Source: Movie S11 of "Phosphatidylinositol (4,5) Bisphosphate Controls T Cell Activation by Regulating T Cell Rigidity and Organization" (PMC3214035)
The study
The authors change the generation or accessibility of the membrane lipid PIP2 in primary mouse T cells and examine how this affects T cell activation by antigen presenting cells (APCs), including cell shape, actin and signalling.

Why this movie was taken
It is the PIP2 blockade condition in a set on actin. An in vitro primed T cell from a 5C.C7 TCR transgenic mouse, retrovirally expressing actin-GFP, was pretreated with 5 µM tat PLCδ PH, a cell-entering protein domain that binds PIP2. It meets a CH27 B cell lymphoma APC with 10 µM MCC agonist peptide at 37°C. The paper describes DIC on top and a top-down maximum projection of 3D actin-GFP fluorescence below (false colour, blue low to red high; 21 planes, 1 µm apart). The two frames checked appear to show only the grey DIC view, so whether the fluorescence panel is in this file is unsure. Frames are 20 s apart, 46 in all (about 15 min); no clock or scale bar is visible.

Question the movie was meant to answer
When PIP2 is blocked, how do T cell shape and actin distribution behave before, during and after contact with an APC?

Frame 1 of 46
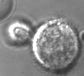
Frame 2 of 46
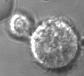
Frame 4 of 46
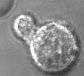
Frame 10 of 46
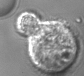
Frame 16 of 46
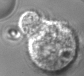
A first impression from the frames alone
The T cell travels around the B cell in one direction for the whole movie, including while it is called stably attached. Frames: the line joining the cell centres keeps turning the same way. The T cell starts beside the B cell's flank and ends near its crown. My by-eye estimate from the sheets is roughly 40 degrees in total: fast in frames 1-3, slow through about frames 10-35, and faster again after about frame 40. Field drift cannot cause this, because translation does not change the angle between two cells. The notes record only the first swing. Inference: the T cell may creep along the APC (a mobile, kinapse-like contact), or the whole pair may rotate. Established knowledge: stable synapses usually stop T cell migration, and PIP2 supports the talin and ERM links that anchor a contact. A slowly sliding contact could therefore be a blockade phenotype that spread area alone would miss. One pair cannot show that.

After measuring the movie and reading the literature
Attached T cell does not circle its partner
In this one pair the line from B cell to T cell swings by about 39 degrees, but after attachment the inside of the B cell turns by about as much overall, so there is no net travel of the T cell around it; how the two cells turn relative to each other, and why, stays unknown.

A T cell that recognises a B cell usually stops and holds on. The first reader saw the T cell move from the B cell's flank towards its crown and suggested that, with PIP2 blocked, the contact slowly slides.

First, what went against my own reading: I initially took the pair to turn as one rigid body. The T cell's interior does not turn with the axis. From frame 21 to 46 its texture gives between +0.5 and -27 degrees, opposite to the axis in 11 of 12 settings. That measure is noisy, but it does not support rigid rotation, and I withdraw that claim.

The axis swing itself is real in this one pair: 21.5 degrees in frame 1 to 60.4 in frame 46, or 39 degrees. About 15 of these come in frames 1-4, while the T cell is approaching and coupling (caption: frame 3). The remaining 24 are not one-directional; 14 of 42 steps go backward, with a reversal of about 5 degrees between frames 21 and 29.

The reader's refuting test was rotation of the B-cell texture. Over frames 4-46 it turns 22 to 26 degrees the same way, against 24 for the axis, and added rotations of 6 degrees were recovered. Net travel of the T cell relative to the B-cell interior is therefore about zero. The match is not continuous: the axis leads by 6 degrees at frame 15, lags by 12 at frame 31, and catches up by frame 40. Rocking or rolling is possible. Texture reports the inside of the B cell, so sliding on its surface remains untested, and two particles that might mark the surface disagree with the axis by 4 to 9 degrees and came from outside.

Nothing ties the swing to PIP2. All 4 other movies that could be measured turn by some amount without PIP2 blockade, from about 5-10 to 111 degrees. In both untreated pairs tested, axis and B-cell texture differ more than here: S12 +64 against about +40, and S8 about 0 to -10 against +20 to +31. So their agreement is 1 of 3 pairs, and relative movement is if anything larger without blockade. The second blocked movie, S17, is cropped.

All six main figures were viewed; none plots position around the APC, and the passages read do not mention it. Fig. S4K and Table S1 were unavailable. The nearest opened paper describes synapse breaking on planar surfaces. What is left is an ordinary turning of loosely held cells, cause unknown, with no finding about PIP2.

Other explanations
(1) Steady one-way kinapse-like crawl. Against: net slip about 0, and the slip changes sign (+6 at f15, -12 at f31, 0 at f40). About 7%. (2) Back-and-forth slip or rolling of the T cell on the B cell. For: that mid-movie slip and the contrary T-cell texture. Against: T texture is small, changes shape and varies with lag from +0.5 to -27, and one of six added test rotations came back as -2 for -5. About 35%; not separable from rigid rotation here. (3) PIP2-blockade phenotype. Against: untreated S12 and S8 show larger axis-texture differences (about 22-27 and about 20-40 deg). One blocked pair cannot test it. About 3%. (4) Tilt and projection: T cell is out of focus in f1-4 and then enlarges; likely adds to the early 15 deg, unmeasured since no z data are in the file. (5) Field drift or segmentation: rejected, as translation does not change the angle.

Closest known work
Nearest opened: PMC7049817 (passages), T cells break synapse symmetry and polarise to migrate on planar surfaces as WASP-driven actin foci are lost. Same topic as the proposed mobile contact; differs because no net travel is shown here and the partner is a free cell. PMC7921939 (opened, passages): DIC morphometrics of T cell-APC couples (interface, lamella), no axis rotation in those passages. PMC5775504 (abstract only): synapse and kinapse modes. PMC4865508 (abstract only): PIP2 and stable adhesion to APCs. Rotation searches found nothing on point, a weak negative. Left as new: nothing established.

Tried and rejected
Free-radius fit failed (B circle swelled), replaced by a check. Integer-degree correlation replaced by checks. My own first wording, that the pair turns as one rigid body, was withdrawn after checks. P and Q dropped as main evidence since they arrive from outside. S17 not usable. No fluorescence in the decoded file, so actin could not be tested. Treated and untreated pairs cannot be compared statistically (1 against a few).

